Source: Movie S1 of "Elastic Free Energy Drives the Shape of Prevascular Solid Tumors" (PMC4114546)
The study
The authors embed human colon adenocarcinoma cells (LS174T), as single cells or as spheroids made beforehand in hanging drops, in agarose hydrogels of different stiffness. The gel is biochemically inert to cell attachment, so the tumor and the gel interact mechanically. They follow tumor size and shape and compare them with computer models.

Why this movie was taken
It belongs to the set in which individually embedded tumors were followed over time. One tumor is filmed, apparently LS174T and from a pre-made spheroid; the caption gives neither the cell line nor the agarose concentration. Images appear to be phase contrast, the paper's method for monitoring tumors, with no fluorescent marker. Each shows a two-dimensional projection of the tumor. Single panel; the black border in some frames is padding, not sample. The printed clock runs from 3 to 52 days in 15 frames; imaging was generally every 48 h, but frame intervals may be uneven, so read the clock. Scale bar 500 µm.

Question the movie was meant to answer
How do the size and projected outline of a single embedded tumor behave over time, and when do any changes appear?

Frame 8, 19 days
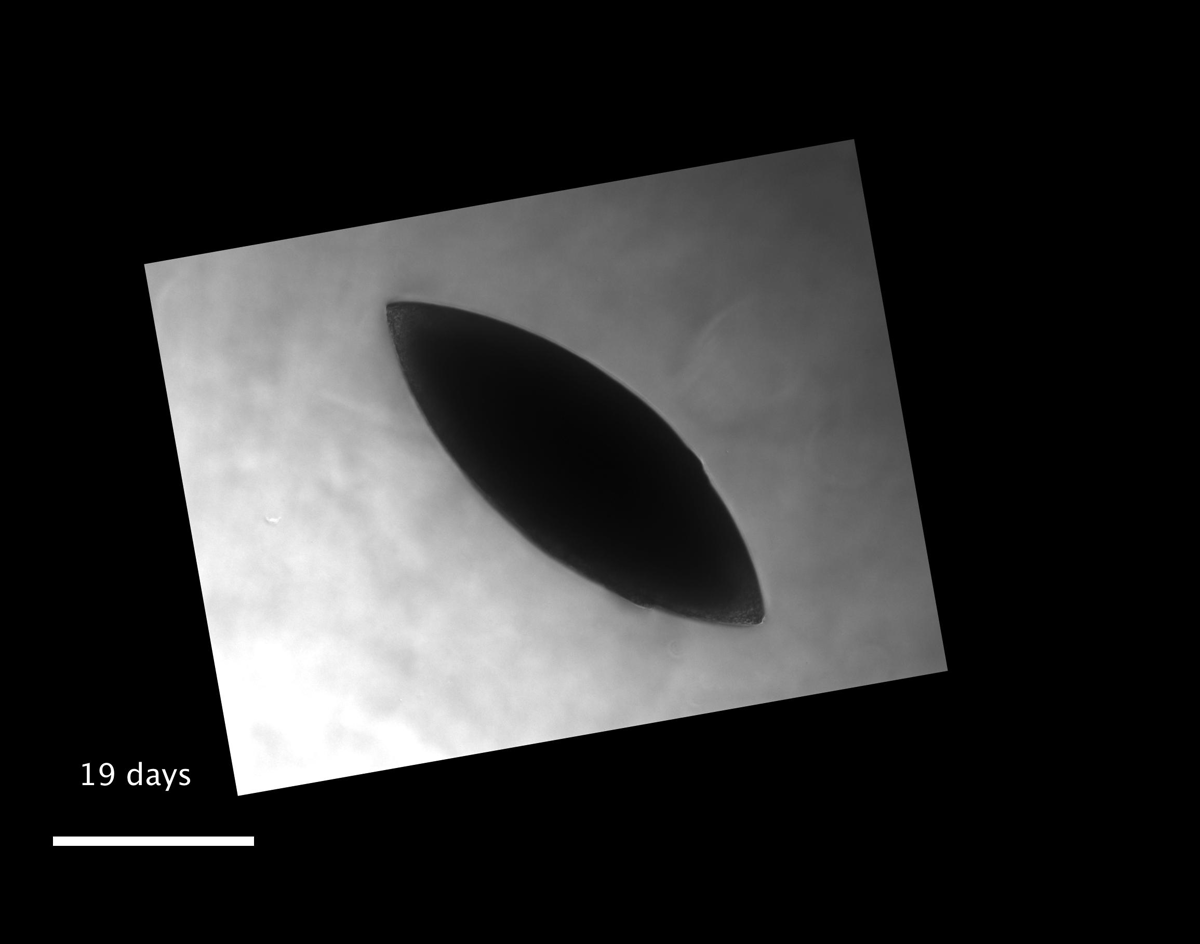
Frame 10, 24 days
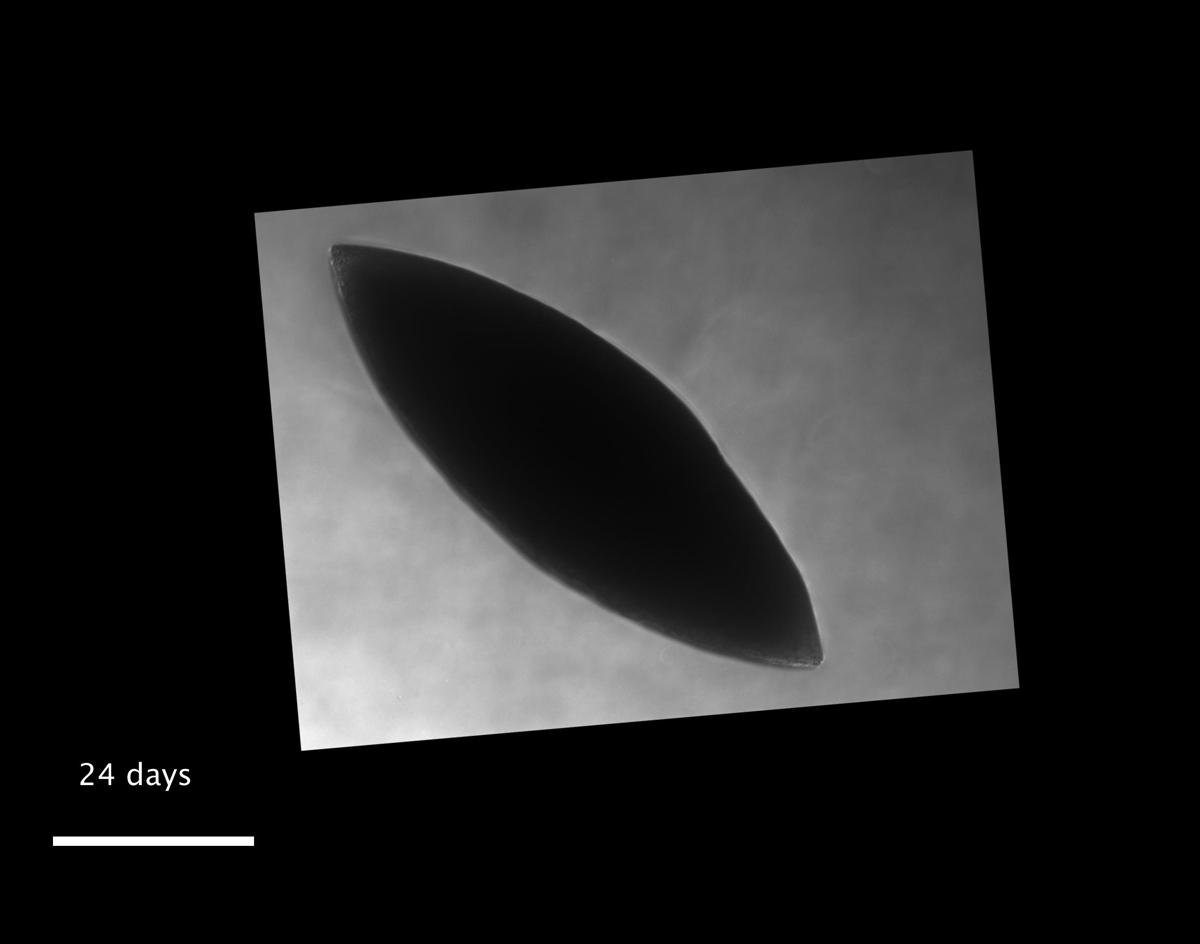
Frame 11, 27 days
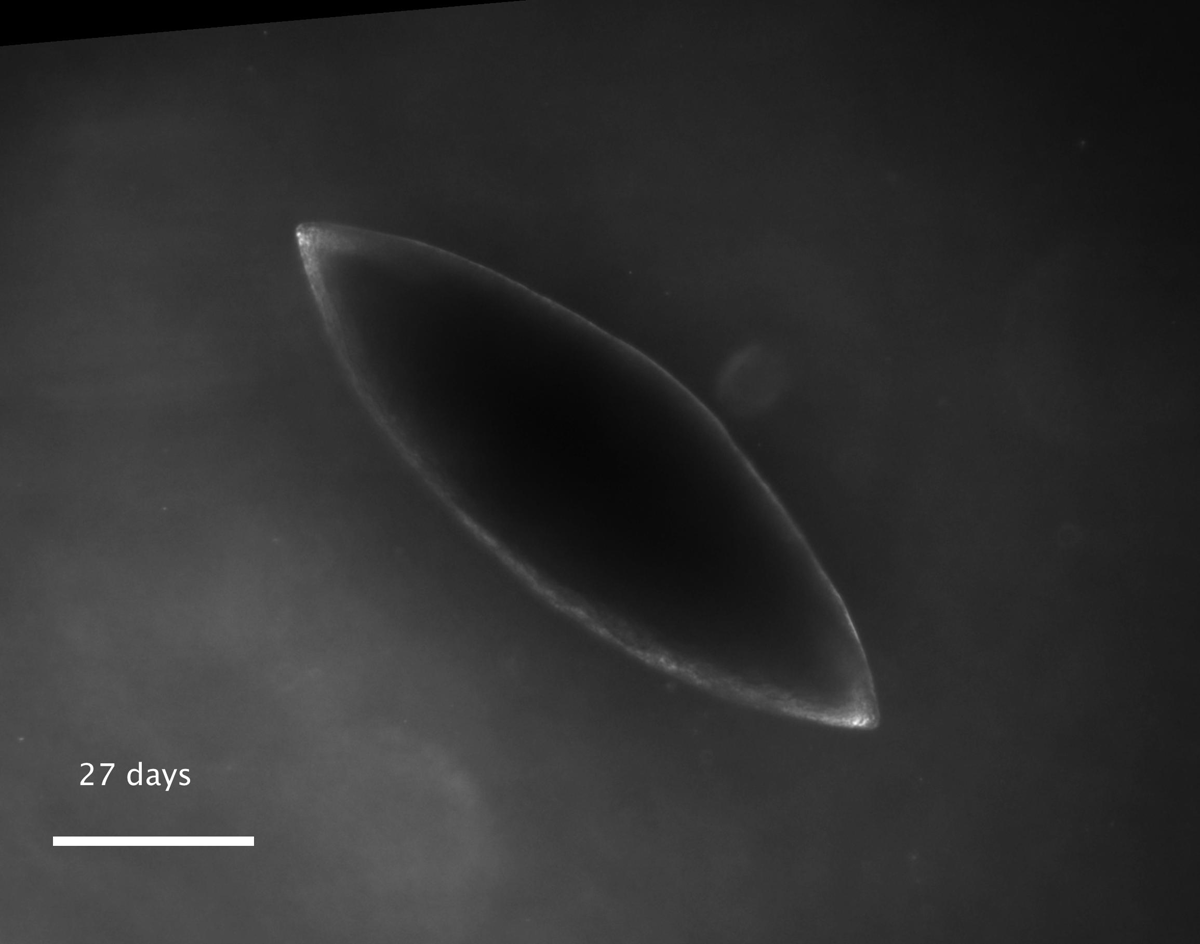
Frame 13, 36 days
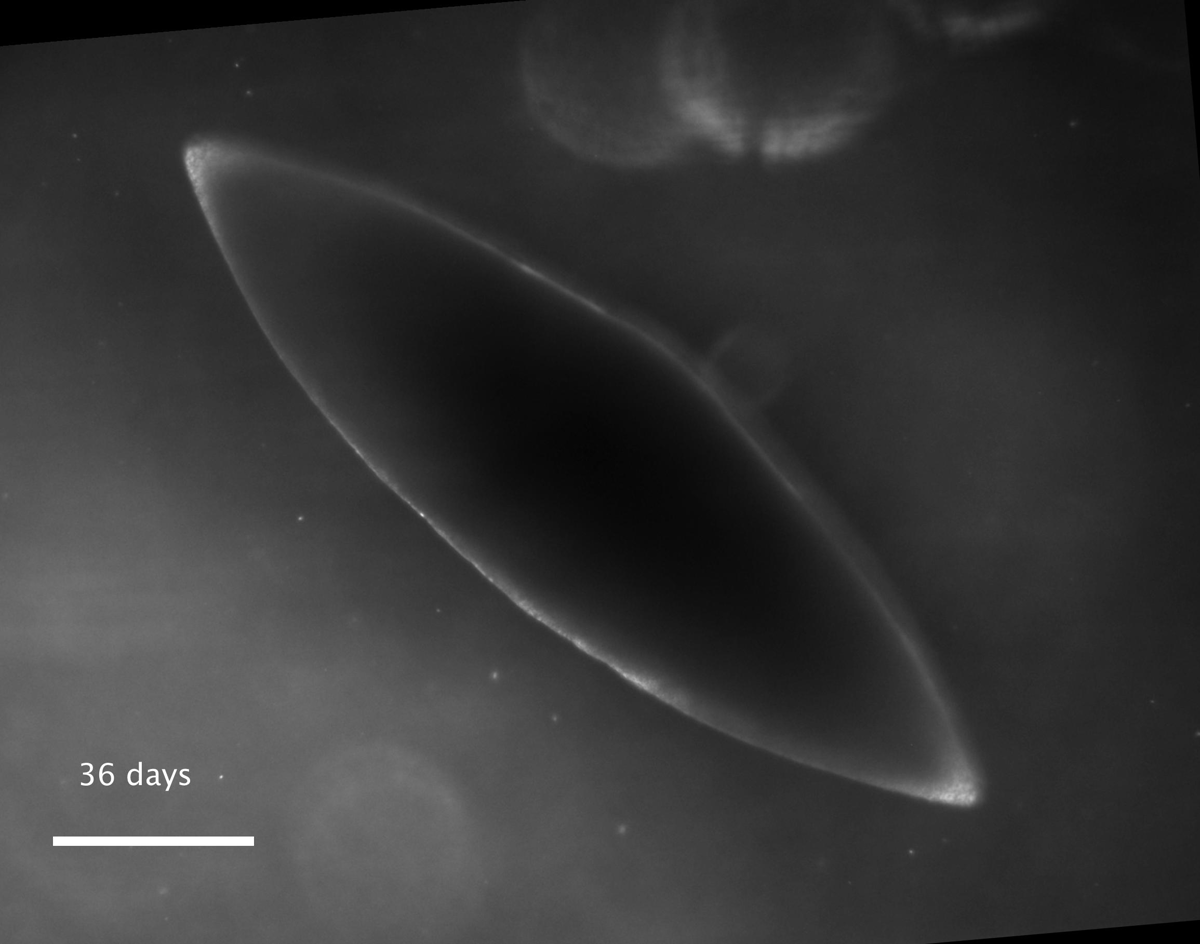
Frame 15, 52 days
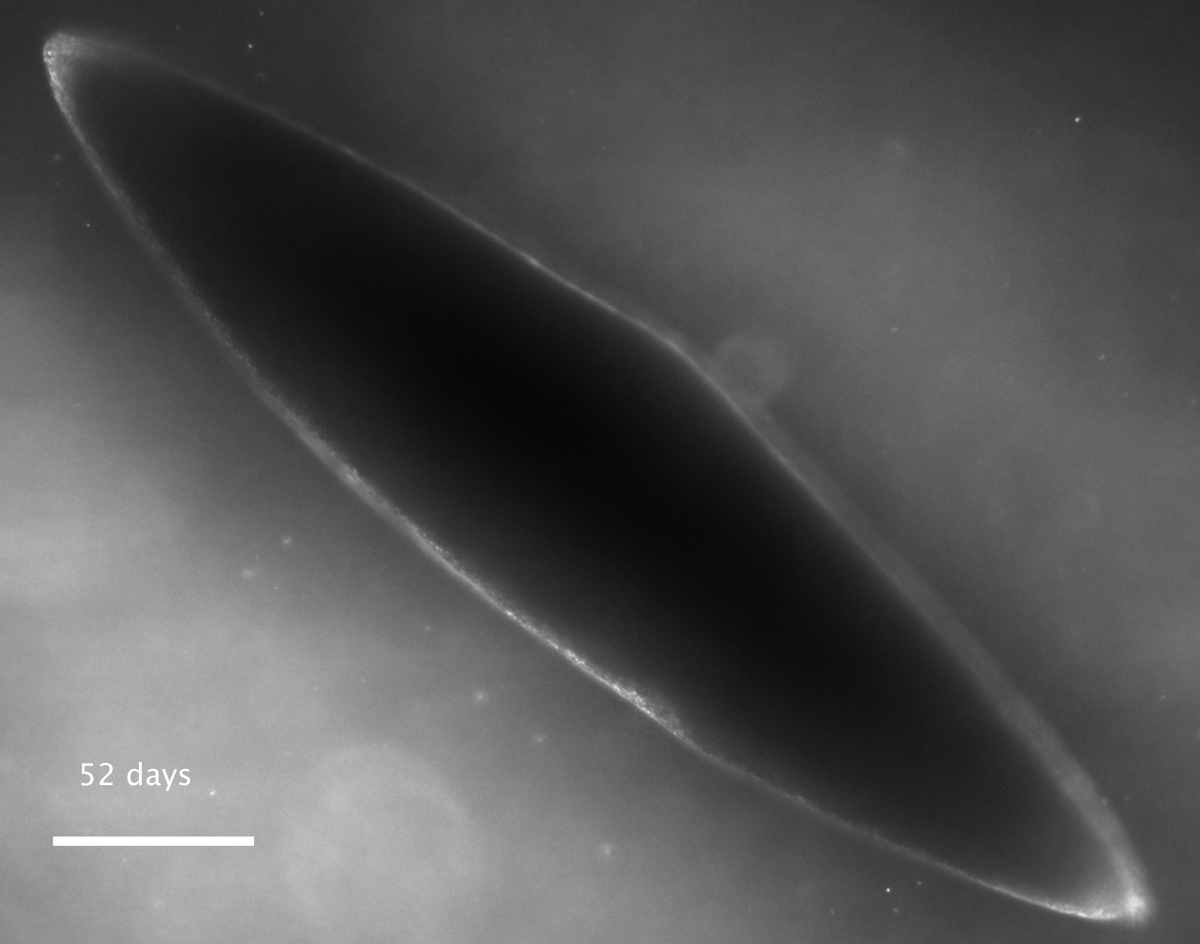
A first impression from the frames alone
From about day 22 width grows roughly as the square root of length, the scaling expected of a crack held at its splitting threshold. Seen, from the sizes in the notes: width squared divided by length rises from about 80 µm at 8 days to 110 at 10, 135 at 14, 165 at 19 and 185 at 22. It then stays within roughly 175-210 through 52 days, while length more than doubles. Established: in linear elastic fracture mechanics, a pressurised crack that always sits at the critical toughness opens in proportion to the square root of its length, and the driving pressure falls as one over that root. Inference: early growth mixes inflation with opening, then the tumor enters a regime in which gel toughness and stiffness set the thickness. If so, gel pressure on the tumor would fall as it grows, so the late slowing would not come from mounting compression. Linear theory is only approximate at these opening ratios, and one tumor gives a short scaling range.

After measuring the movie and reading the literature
A flattening tumor's thickening slows as it lengthens
In the one tumor that could be measured, thickening slowed while lengthening went on, and the apparent square-root link between thickness and length looks more like the average of a falling slope than a fixed law, so it does not show that the gel is splitting at a constant threshold.

The cause could not be tested: there are no gel stress maps, no gel toughness or concentration, no imaging of a crack front, and no second edge-on growth series. What follows concerns one tumor, 1 of 1 measurable; none of the three other movies can test it.

The first reader proposed that from about day 22 thickness rises as the square root of length, as for a gel splitting at fixed toughness. The arithmetic holds. Length grows from 320 µm at day 8 to 1480 at day 22 and 3519 at day 52; width from 170 to 531 to about 825. Width squared over length rises from 90 to 191 µm by day 22, then stays at 191-224. One fit to the seven later points gives 0.52±0.04, and a square root is an adequate description of them.

A distinct regime is less secure. The slope is 0.71 over days 12-24 and about 0.4 over days 27-52, each inside one imaging setup, so a scale error does not create that difference; two edge definitions agree. There is no break at day 22, and a saturating curve fits as well from day 22 and better from day 17. In the reader's favour, days 27-52 alone do not exclude one half, and the curvature that speaks against a constant exponent within days 22-52 spans the imaging change. A fixed tilt would raise, not lower, the late slope.

The mechanics remain open. Pointed tips and published planar cracks around oblate spheroids in agarose favour a split gel, and a second tumor's two quoted end points give 0.52. Against simple linear theory are the narrower-than-elliptic outline, the large implied strains, and my fits to the paper's Table S1: 0.76±0.07 across eight small tumors in 1% gel and nearly 1 across three in 0.5% gel. The authors detected no tumor-associated cracks. Falling gel pressure is inference only.

The paper reports the flattening; its Fig S1, which plots aspect ratio over time for 11 tumors, could not be opened. The text read states no thickness-length law. Nearest known are cracked agarose around spheroids and a proposed changeover to crack-like growth in soft solids. Ten searches of the openly licensed literature did not turn up this scaling for tumors.

What remains is modest: in this tumor thickening slowed strongly after about day 31 while lengthening slowed only mildly. Many edge-on tumors in gels of known toughness would decide why.

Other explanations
What sets the thickness curve:

1. Constant-toughness linear crack (the reader's), about 20%. For: n near 0.5 for d22-52; square root is an adequate one-parameter fit; Fig S7a's quoted end points (160 µm at aspect 1.2, 920 at 2.8) give n 0.52, though from two points and starting nearly spherical. Against: falling slope; outline area only about 0.87-0.89 of an ellipse from day 22 although a uniformly pressurised linear crack opens as an ellipse; linear pressure/E would be 0.38 to 0.24, too large for linear theory; Table S1's eight 1% gel tumors give 0.76±0.07 and its three 0.5% tumors about 0.96-0.99, cross-sectional and small. Prefactor needs fracture energy/E about 105 µm (0.07 J/m² at 0.7 kPa or 0.4 at 4 kPa), untestable here.
2. Saturating thickness from nutrient limits, compression or gel creep, about 40%. For: saturating curve fits equally well from d22, better from d17. Against: descriptive fit only; its limit (about 980 µm) is extrapolated; no growth or death data.
3. Nonlinear or cohesive fracture, or toughness changing with time, about 25%. For: pointed tips, late slope near 0.4. Unmeasured.
4. Elastic energy minimisation (source authors), about 10%. Explains flattening, gives no growth path; computed aspect ratios stop at 3.
5. Tilt, scale or edge definition, about 5%. Fixed tilt is at most 13.5° and correcting 5° lowers the late exponent to 0.36. Fits inside each setup keep the early-late difference, which a scale error cannot create. Rotation during growth not excluded.

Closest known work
Nearest opened: PMC2645686 (Cheng 2009; targeted passages). Same: growing spheroids make agarose fail in planar cracks, and spheroids in cracks are oblate. Differs: no thickness-length path in the passages read. Left as new: only the long thickness-length trajectory of one tumor, not its cause.
PMC7101206 (Kim 2020; passages opened). Same: hypothesised changeover from scale-free to crack-like growth when size exceeds fracture energy/modulus; a lenticular crack around a swelling salt crystal. Differs: non-living droplets at constant aspect.
PMC11538219 (passages opened): discoid macrophage spheroids in agarose; microcrack assumed in a model, not observed.
PMC5210692 (not opened, search result): penny-shaped fracture theory including toughness.
PMC12278213 (not opened, search result): proliferating microbes fracture hydrogels.
PMC4114546 (opened): source paper.

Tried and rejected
Halo-inclusive early masks, replaced by threshold-swept masks. Ellipse-guided edge tracker, failed on days 31-39, replaced. Scale or edge change as cause of the early-late slope difference: rejected by same-setup fits and two edges, but not excluded for the curvature within d22-52. Static tilt as cause of the low late slope: wrong sign. Movie S2 as control: thickness hidden. Constant aspect: fails after day 10, though days 8-10 are close to it (local slope 0.95). Prefactor test: abandoned, no toughness or gel concentration.

